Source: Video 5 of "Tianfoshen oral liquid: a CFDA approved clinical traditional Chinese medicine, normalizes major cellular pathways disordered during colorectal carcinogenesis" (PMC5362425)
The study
The authors test whether Tianfoshen oral liquid (TFS), a traditional Chinese medicine made from eight herbs and used for lung cancer, affects human colorectal cancer cells. They image several cancer lines, and a colon epithelial line for comparison, with and without TFS in an IncuCyte ZOOM live imaging system.

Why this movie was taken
It is an untreated control, most likely LS174T human colorectal cancer cells in culture medium without TFS, to be compared with a matching film of cells given 2.63 mg/ml TFS. Single panel, phase contrast, no fluorescent marker; the grey levels show cell outlines and bare background. One image every hour for 48 h, with the clock printed at lower right (day 0, 0:00 to day 2, 0:00). The printed field is 2.40 x 1.80 mm; scale bar 500 µm.

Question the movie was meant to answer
How do the number of cells, the area they cover and their appearance behave over two days without the drug?

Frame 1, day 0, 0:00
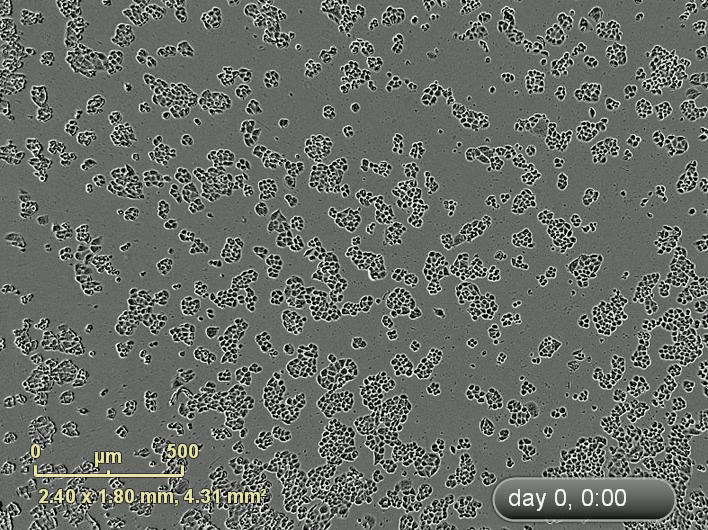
These are human colon epithelial cells growing on plastic, but which line they are, and whether the medium contains TFS, is uncertain. They were listed as probably untreated LS174T, a colon carcinoma line with KRAS G12D (PMC6721647). Yet they look unlike the fifth film of the series, the one captioned untreated LS174T, whose clumps are more irregular and piled up. They closely match the seventh film, captioned untreated NCM460, a line derived from normal colon mucosa (PMC6992008), and this film appears to be the eighth, captioned NCM460 with 10.5 mg/ml TFS. In either case, integrins probably anchor the cells and cell-cell junctions keep daughters beside their parents, so each island grows as a small colony. The film can show how fast division and spreading outrun death and detachment.

At the start, the cells are already attached and social: most sit in compact islands of a few to several dozen, with few singles. Bright rims and tightly packed, small cell bodies suggest many are still rounded and thick, while a few flatter, angular cells at some colonies have spread further. Islands may come from earlier division, or from clumps that never separated at seeding; one frame cannot decide. Colonies already merge in the denser lower part of the field, but cells cover only about 37% of it, so growth is not yet limited by space overall. Widespread death is not evident, though phase contrast alone cannot report viability.

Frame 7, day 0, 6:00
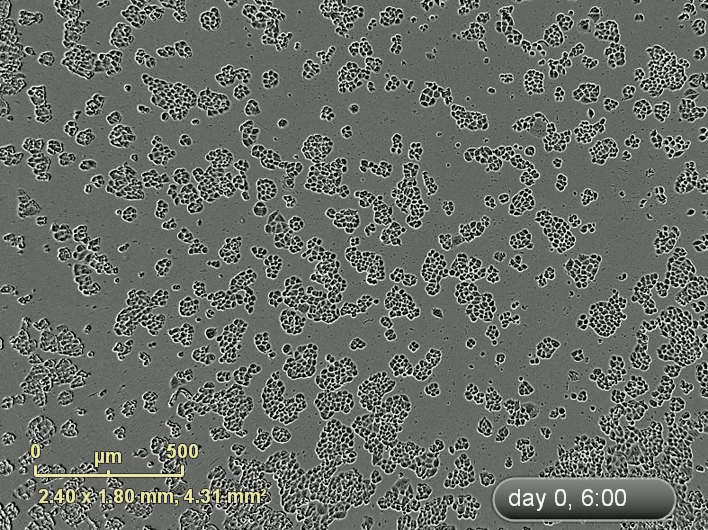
The colonies are reshaping in place and already growing over these six hours. Nearly every island keeps its place and neighbours, so cell-cell adhesion is holding the groups together and few cells migrate away. Within islands, cells shift and repack: a lower-central colony that held several broad, flat cells gradually becomes a tight cluster of small bodies, while flatter cells appear in a few other islands. Spreading therefore looks reversible, probably set by a changing balance between integrin-based traction on the plastic and actomyosin tension pulling cells together, though division of the broad cells could also contribute to the packing.

Covered area rises from about 37 to 41% of the field and countable cell bodies by about 11%. Area and number rise together, so division, rather than flattening of existing cells, is probably already supplying the growth, without an obvious lag. Some adjoining clusters in the centre form more continuous colonies, but open substrate remains extensive. No wave of shrinkage, fragmentation or detachment appears, so losses are low at this stage.

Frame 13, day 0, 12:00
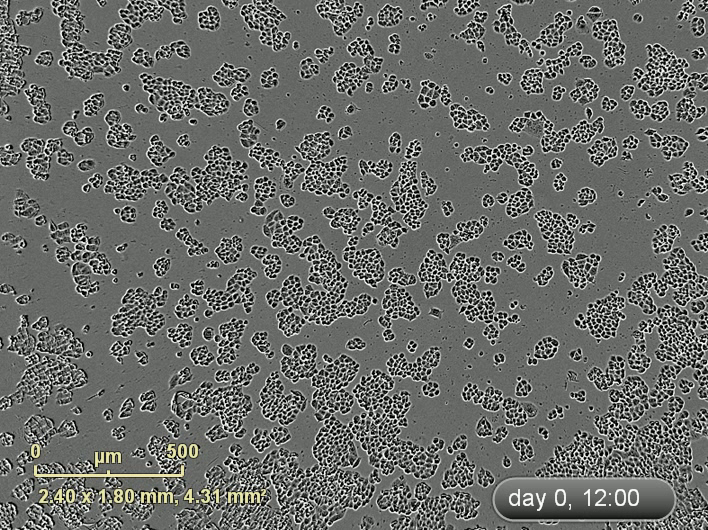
The colonies now grow somewhat faster and fuse, with cells staying attached to their neighbours rather than dispersing. Two stacked clusters in the lower centre close the gap between them and become one continuous colony, while a crescent-shaped colony just beside them gradually fills its notch. The gaps close over several hours with little travel by whole islands, so local crowding and edge advance, rather than long-range migration, probably bring the colonies together. When edges touch, new cadherin contacts could hold them, and cohesion plus cortical tension would favour rounder outlines.

Covered area rises from about 41 to 48% and countable cell bodies by about 16%, so spacing inside the islands stays the same while they enlarge. Division adding cells explains that best, because flattening alone would thin the islands out; individual mitoses cannot be resolved here. A few broad cells persist at colony margins, so spreading still varies from cell to cell. Open plastic remains plentiful between islands, and no widespread loss appears, so gains clearly exceed losses.

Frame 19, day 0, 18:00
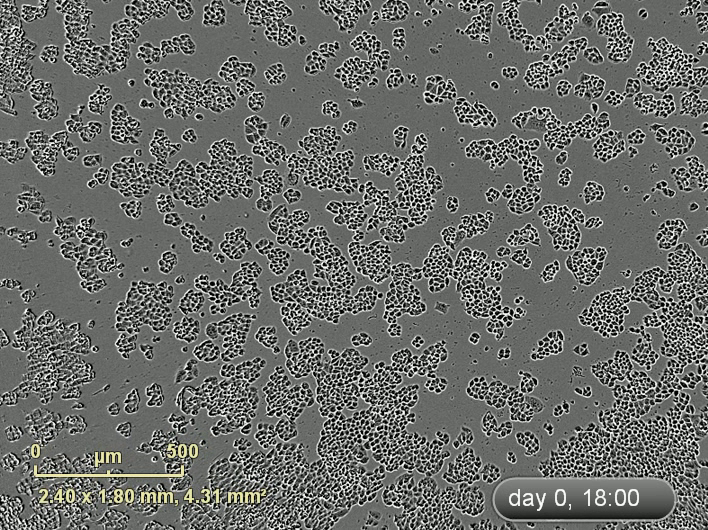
The colonies are now joining into sheets where they are crowded, and contact between neighbours is turning separate islands into shared epithelium. In the lower centre, several clusters that were still divided by narrow channels become one broad, nearly continuous colony, as the channels close over hours while the islands largely hold their positions. In the upper centre, a tall colony likewise links up with the smaller clusters beside it. Edge advance and crowding, with division probably supplying the extra cells, explain this better than migration. The merged cells stay small and tightly packed instead of thinning out to cover the gaps, which supports real growth, although single divisions are still unresolved.

Growth is uneven: several isolated groups of only a few cells barely enlarge. They may be cycling slowly or out of phase, or simply have few cells to divide. Open plastic remains, especially in the upper right, and no widespread rounding-off or loss appears, so space limits cells locally but not across the culture.

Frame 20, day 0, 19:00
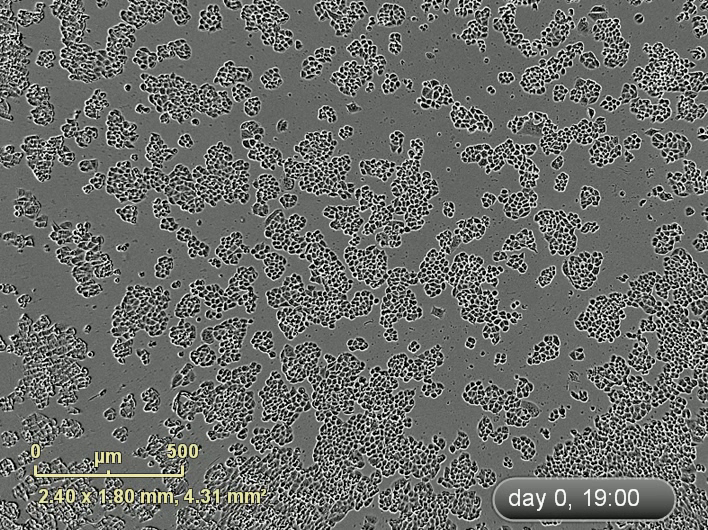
The colonies change very little in this hour, which fits growth that works over many hours: covered area and countable cell bodies each rise by only about 2%, too little to judge by eye. Nearly every island keeps its outline and neighbours. Almost all of them are displaced together by the same small amount, so this is a shift of the imaged field, not migration.

The faster activity is local. In the lower centre, a small group of flat cells draws out a more pointed margin, while broad cells at the edges of nearby colonies stay spread. Actin-driven protrusion and adhesion turnover can probably reshape an edge within an hour, whereas adding cells takes much longer. The narrow clefts left within the merged sheet largely persist, so fusion there is still incomplete. No burst of rounding, fragmentation or detachment appears, and the colonies remain cohesive.

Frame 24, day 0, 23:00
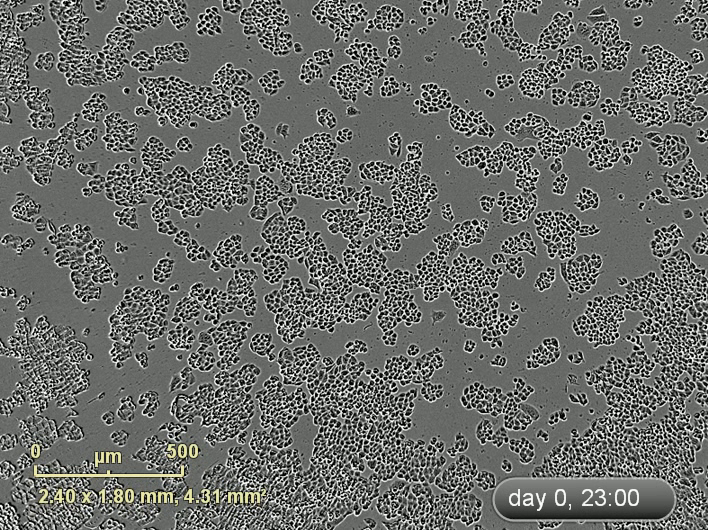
Colony fusion is now catching up with the unfinished contacts, so neighbouring islands increasingly behave as one epithelial sheet. In the centre, the rounded colony closes the thin channel separating it from the elongated colony beside it and joins its neighbour on the other side, gradually over these four hours. In the lower-centre sheet, most of the clefts that persisted at 19:00 fade, and the bright boundaries between former islands give way to continuous packing. Free edges have probably been replaced by cell-cell junctions, with modest crowding from division bringing them together; the islands themselves barely travel.

Some cells near the sheet's upper edge look broader or more elongated, and a flat cell lies in a notch between central colonies, so local spreading probably helps bridge gaps too. Covered area rises from about 55 to 60% and cell bodies by a similar share. The few clusters that are still isolated seem to keep growing, though slowly for the eye, while wider gaps stay open, so fusion probably depends on how close the neighbours are rather than on which islands are growing. No widespread detachment or fragmentation is seen.

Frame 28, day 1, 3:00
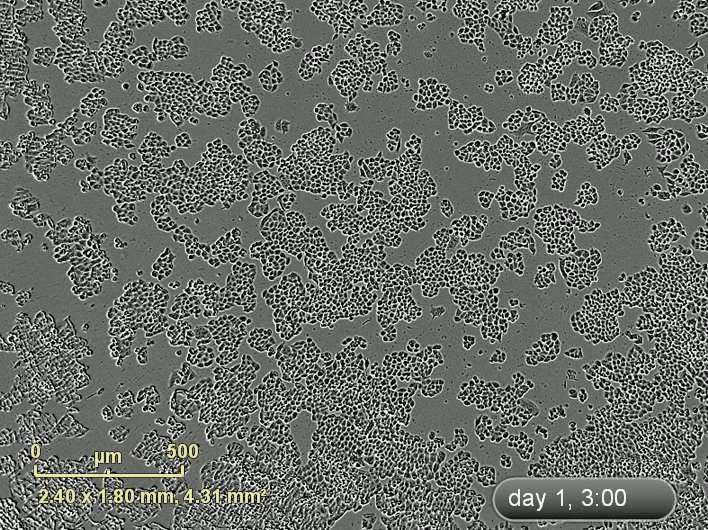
The central colonies are consolidating into larger epithelial sheets, mostly by sealing clefts already lined by cells on both sides. In the large central colony, the slot beside its right-hand arm narrows steadily and is almost filled after four hours, with only a trace of plastic left. In the lower-centre sheet, the neighbouring colony joins more broadly, leaving a tapered pocket of plastic still open. Narrow gaps therefore close in hours, probably through edge advance and new junctions, while the wide channel between the two sheets persists because few cells venture across it.

The broad cells seen earlier at the lower sheet's upper edge give way to small, packed bodies, and the flat cell in the central notch stretches out and is then no longer distinct. This again suggests that spreading is temporary and that edge cells are drawn back into the colony, though division could add to the packing. Cell bodies increase by about 10% while covered area rises from 60 to about 65%, so packing begins to tighten slightly. Isolated clusters change little, and no widespread loss appears.

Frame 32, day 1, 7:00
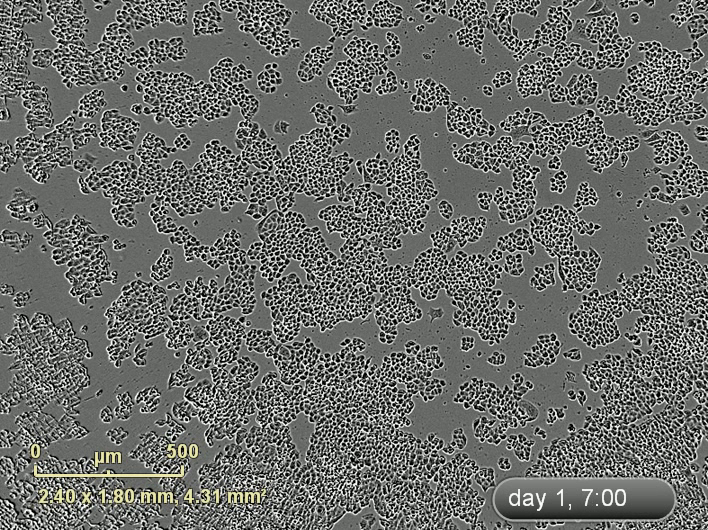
The colonies keep knitting into larger sheets, and at one margin stored tension seems to let go. In the lower left of the centre, a colony's edge has been held out as a taut arch since early in the film, joined at its far end to a patch of flat cells, with a small bare hole beneath. It holds its shape until 5:00, but by 6:00 it has snapped inward by about 50 µm: the margin is folded into a thick, bright-edged border, and the flat patch is left behind as a nearly separate cluster. A collapse within one hour is too fast for division; probably an adhesion failed and actomyosin tension and elastic recoil pulled the strand in. The arch could partly be a stiff fibre rather than cells.

Elsewhere neighbouring islands meet at their closest points: a chain of cells joins the colony below it, and a small rounded cluster links with the colony beside it. The channel between the two central sheets narrows to almost nothing at its left end, near a persistent broad cell, but stays open where it is wide. The tapered pocket also remains, so being surrounded by cells does not guarantee quick closure. Packing looks slightly tighter, consistent with continued division, though mitoses are unresolved, and no widespread loss appears.

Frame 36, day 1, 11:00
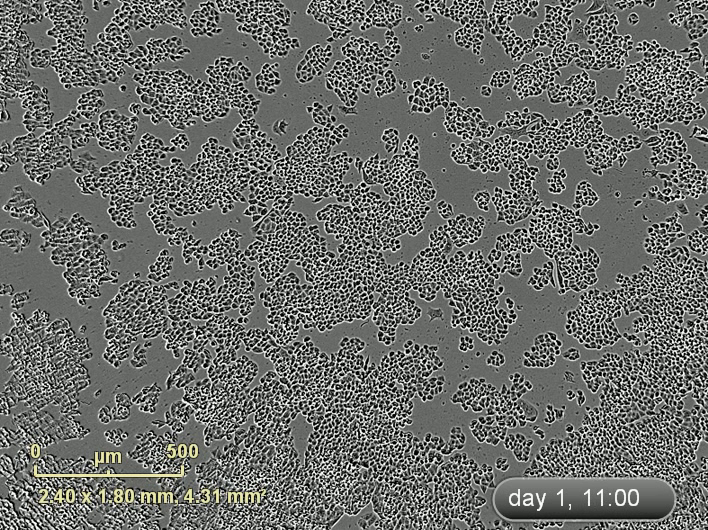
The colonies keep fusing at their narrowest gaps, while the wider spaces barely shrink. At the left end of the channel between the two central sheets, the margins now appear to meet, and the broad cell that sat there is no longer distinct. It was probably drawn into the junction as new cell-cell contacts formed, though division or overlap could also hide it. The wide part of the channel and the tapered pocket stay open, so closure still depends on distance.

Most cells remain small and packed, but a few become long and thin. Broad cells at the upper-left edge of the central sheet give way to a spindle, and another lengthens along a cleft in a colony to the right, where a neighbouring cluster draws close. Cells in narrow clefts are probably stretched between adhesions and squeezed by crowding; so few spindles argue against general epithelial-mesenchymal change. The denser sheets fit continued division, and no widespread loss is seen.

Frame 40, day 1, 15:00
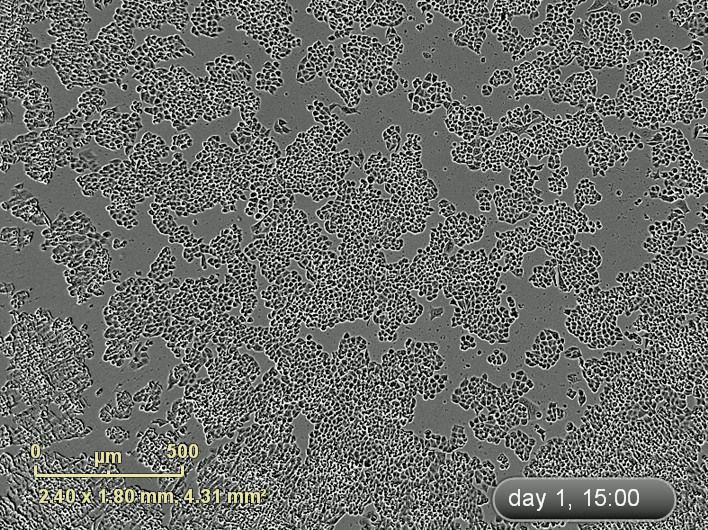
The colonies now spread at the same pace as they add cells, so the sheets grow without packing visibly tighter. Covered area rises from about 72 to 76% of the field and countable cell bodies by a similar 4%, leaving the spacing between cells steady. Continued division within a cohesive layer, matched by outward advance of free edges, would produce this; single mitoses remain unresolved. The gain is spread over many margins, and the wide channel between the two central sheets and the tapered pocket persist, although the pocket shrinks a little. The contact at the channel's left end holds through all four hours, so it is probably a stable junction rather than a chance overlap.

The edges remain mobile. A rounded lobe facing the channel becomes more pointed within about two hours, then broadens again, and the spindle beside it is no longer distinct. Higher up, an elongated island draws against its larger neighbour, and a nearby isolated flat cell pulls into a compact shape. Spindle and spread forms thus still look temporary, set by local adhesion and tension. No widespread rounding-off or detachment appears.

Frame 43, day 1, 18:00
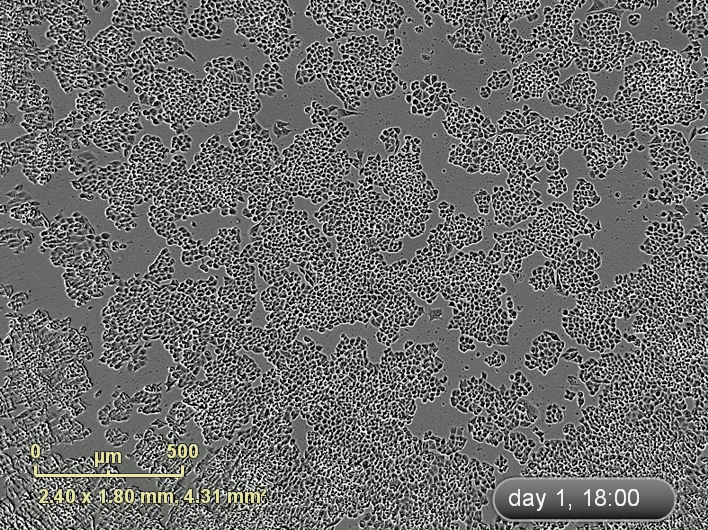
The two central sheets are approaching a second meeting point, again where their margins were already closest. A lobe hanging from the upper sheet and the shoulder of the lower sheet draw together over these three hours until they nearly or just touch, leaving a deeper, U-shaped notch beside them. Crowding from division probably pushes both edges out, with protrusion helping across the last few cell widths. The wide channel and the tapered pocket remain.

Spreading also resumes at free edges. The isolated cell that had drawn in by 15:00 flattens into an angular shape, so its rounding was not lasting loss of attachment. Spindle cells extend from two upper colonies onto bare plastic, and another stretches within a cleft of the upper central sheet. Because spindles also form where neighbours do not confine them, squeezing alone, suggested earlier, cannot explain elongation; protrusion and traction probably contribute. The sheets stay tightly packed, with no widespread loss.

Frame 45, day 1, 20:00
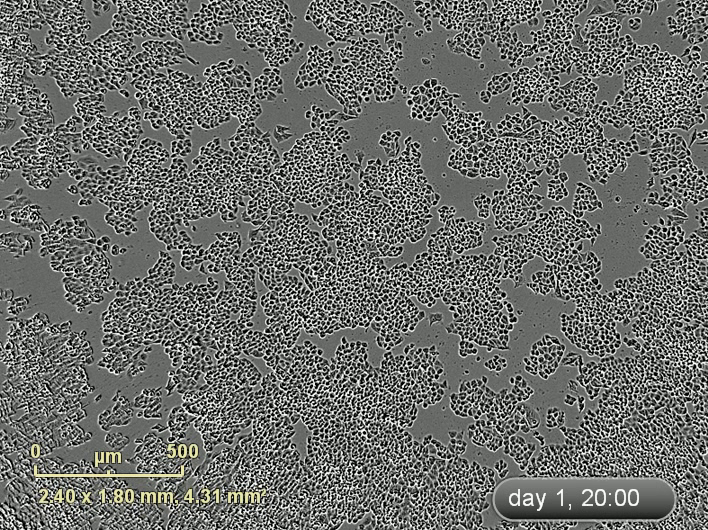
The sheets consolidate only slightly in these two hours: covered area and countable cell bodies each rise by about 2.5%, which is what slow net growth by division predicts. The tip of the upper central lobe now touches the shoulder of the lower sheet through a bridge about one cell wide, with no bare strip left between them. Whether this is a lasting junction remains open, since phase contrast shows contact but not cadherin. The wide channel, the U-shaped notch and the tapered pocket all persist.

Free-edge cells remain the most changeable. The isolated flat cell keeps its angular, spread shape, so it is still well attached, and one upper colony's spindle persists on bare plastic. Another colony's outstretched tip draws back a little, probably through adhesion release and contraction. Spreading is therefore regulated cell by cell. No widespread rounding-off or loss appears, and the dense sheets stay cohesive.

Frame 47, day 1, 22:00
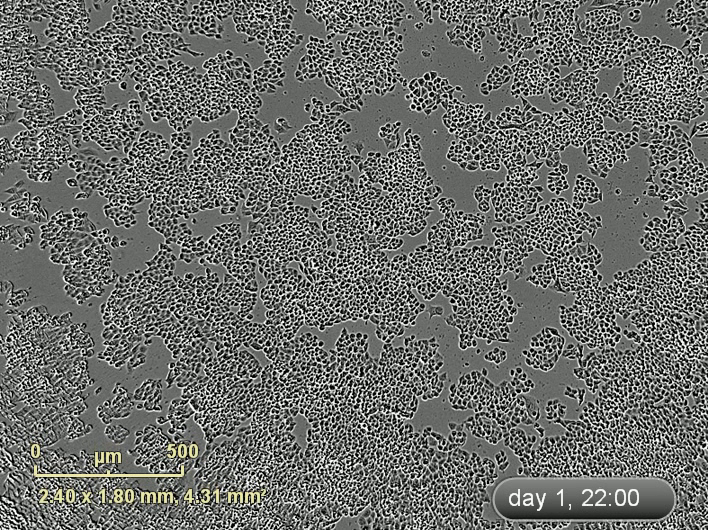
The sheets are barely changing at their narrowest clefts, although cells on both sides have only a cell width or so to cross. In the upper central sheet, the long vertical cleft is already pinched to a few micrometres at its middle, with a wider pocket below, and it stays that way through these two hours. To its left, the gap between a small colony and the sheet beneath thins, probably through edge advance plus crowding from division. Closing the last few micrometres therefore seems slower than approaching them. The wide channel and tapered pocket persist, and the upper lobe still meets the lower shoulder only through its narrow bridge, so a broad fusion there remains unproven.

The isolated cell that stayed angular at 20:00 has drawn into a smaller, more compact body. Having rounded and respread once already, it probably contracted again by releasing adhesions, though rounding before mitosis is also possible. Another lone flat cell beside the central sheet stays spread. There is no widespread loss.

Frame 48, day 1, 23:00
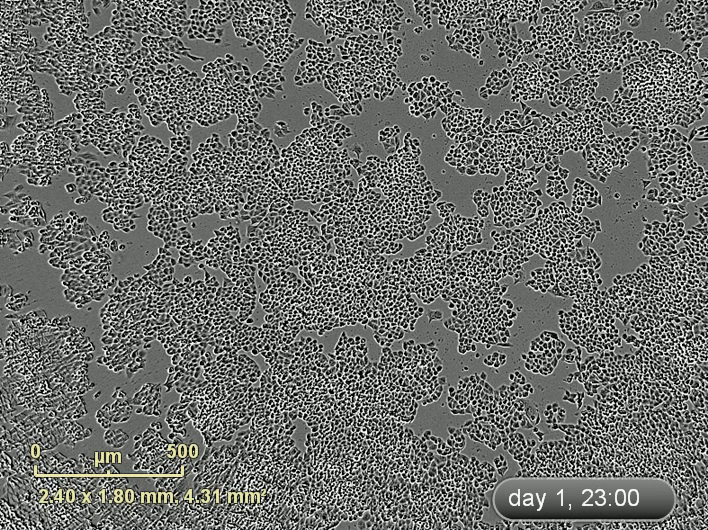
The sheets hold nearly steady over this hour, so contact-making is slow even where the gap left is under a cell width or so. The vertical cleft in the upper central sheet, almost pinched shut at 22:00, still shows a thin opening at its middle with the pocket open below it. The upper lobe also stays joined to the lower shoulder by only a one-cell-wide bridge, which has neither parted nor broadened clearly. Contact therefore does not quickly become broad fusion; each edge probably needs stable protrusions and new cadherin junctions, or more crowding, to finish.

The lower sheet's pointed tip still projects into the wide channel, and the lone flat cell beside the sheets stays spread with pointed corners, so its adhesions are intact. Cell bodies and covered area rise by less than 2% this hour, which the eye cannot detect. The tapered pocket persists, and no widespread rounding-off or loss appears late in the second day.

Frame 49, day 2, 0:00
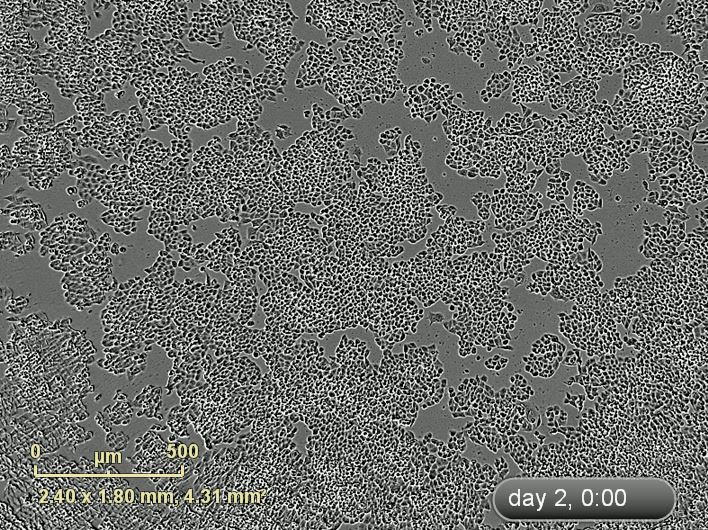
The sheets end the two days cohesive and barely changed from an hour ago, as slow net growth predicts. The vertical cleft keeps its pinched opening, a few micrometres wide for about four hours now, so near-contact has not become fusion. The upper lobe still rests on the lower shoulder through its narrow bridge, which has held since about 19:00, so adhesion there is probably real even though the seam has not broadened much. The wide channel and tapered pocket remain, and the lower sheet's tip still points into the channel. The lone flat cell keeps its pointed corners, so it remains attached.

Over 48 h, separate islands became broad sheets: covered area rose from about 37 to 83% of the field and countable cell bodies about 2.4-fold, with spacing nearly unchanged. Net division, with free edges advancing to make room, best explains this, although single mitoses were not seen. Relative growth slowed late: numbers rose at a pace that would double them in about 32 h on the first day, but about 60 h over the last half day. Crowded interiors may divide less often, though undercounting in dense sheets could contribute. No widespread rounding or detachment appeared, but phase contrast would miss scattered deaths. Because the film's label is doubtful, this growth should not be taken as an untreated baseline without confirming the line and medium.

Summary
These human colon epithelial cells grow as cohesive colonies: integrins probably anchor them to plastic, cell-cell junctions keep daughters together, and actomyosin tension probably sets colony shape. At day 0, 0:00 they form many small, separate islands, and they grow from the first hours while repacking in place. From about 12:00 neighbouring islands fuse increasingly, and by 19:00 crowded regions are broad colonies with narrow clefts. Between 23:00 and day 1, 11:00 many clefts seal while wider channels stay open, so closure depends on distance. In that period packing tightens slightly. Between day 1, 5:00 and 6:00 one taut colony margin snaps inward, probably a failed adhesion releasing tension.

From day 1, 11:00 packing holds steady while covered area keeps rising, and relative growth slows. Cells at free edges keep switching between spread, spindle and compact shapes. The islands hardly migrate, and sheets enlarge without their cells thinning out, so net division, helped by edge advance and new contacts, is the best explanation. Individual mitoses, junction proteins and tension were not seen directly. In model colonies, contact inhibition turns early exponential growth into slower growth (PMC7174381), which fits the late slowing but was not tested here.

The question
The movie answers how these cells grow, but perhaps not how untreated LS174T grow. Covered area is about 37% of the field at day 0, 0:00, 55% at 19:00, 68% at day 1, 7:00 and 83% at day 2, 0:00. Countable cell bodies rise about 2.4-fold, an average doubling time near 38 h: about 32 h on the first day and about 60 h over the last half day. Counts are probably low where packing is dense. Appearance stays mostly small, packed and attached, with separate islands becoming joined sheets and only a few flat or spindle cells. No widespread rounding or detachment appears.

The label is doubtful. The film captioned untreated LS174T shows more irregular, piled-up clumps, whereas the film captioned untreated NCM460 looks like this one and grows alike, from about 31 to 78% cover with a 2.5-fold rise in cell bodies. This film appears to be the eighth of the series, captioned NCM460 with 10.5 mg/ml TFS. If so, it would suggest that TFS at that dose does not visibly slow this normal-mucosa line over 48 h. One field each, with no label, cannot prove that or give a death rate.

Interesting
1. A lone cell beside the central sheets stays single and in place for 48 h while neighbouring colonies grow. It begins compact and pointed, flattens from about 9:00 to day 1, 0:00, and late on shows two rounded profiles inside. It may be senescent, differentiated or a cell that copied its nucleus without dividing. Confidence is high that it persists, low on the profiles and cause. Track lone cells, then stain DNA, Ki-67 and senescence-associated β-galactosidase.

2. Isolated clusters grow too. The rounded cluster right of the central sheets, which takes in a tiny satellite near 18:00, triples in area, and its cell bodies with the satellite included from the start rise from about 18 to 47; a cluster of about five cells ends near a dozen. The smallest isolated islands lag only slightly over the first 12 h (about 25% growth against 35%). This supports division rather than gain by fusion. Confidence is high for growth, low for the lag, which rests on few islands. Use a nuclear label and lineage tracking.

3. The tapered pocket shrinks without closing, from roughly 9,500 µm² at day 0, 23:00 to about 3,500 µm² at day 2, 0:00. Its margins therefore advance, but slowly. Local plastic, margin tension or poor protrusion could hold them back. Confidence is high on the shrinkage, low on why. Image actin and E-cadherin, inhibit myosin, and repeat on uniformly coated plastic.

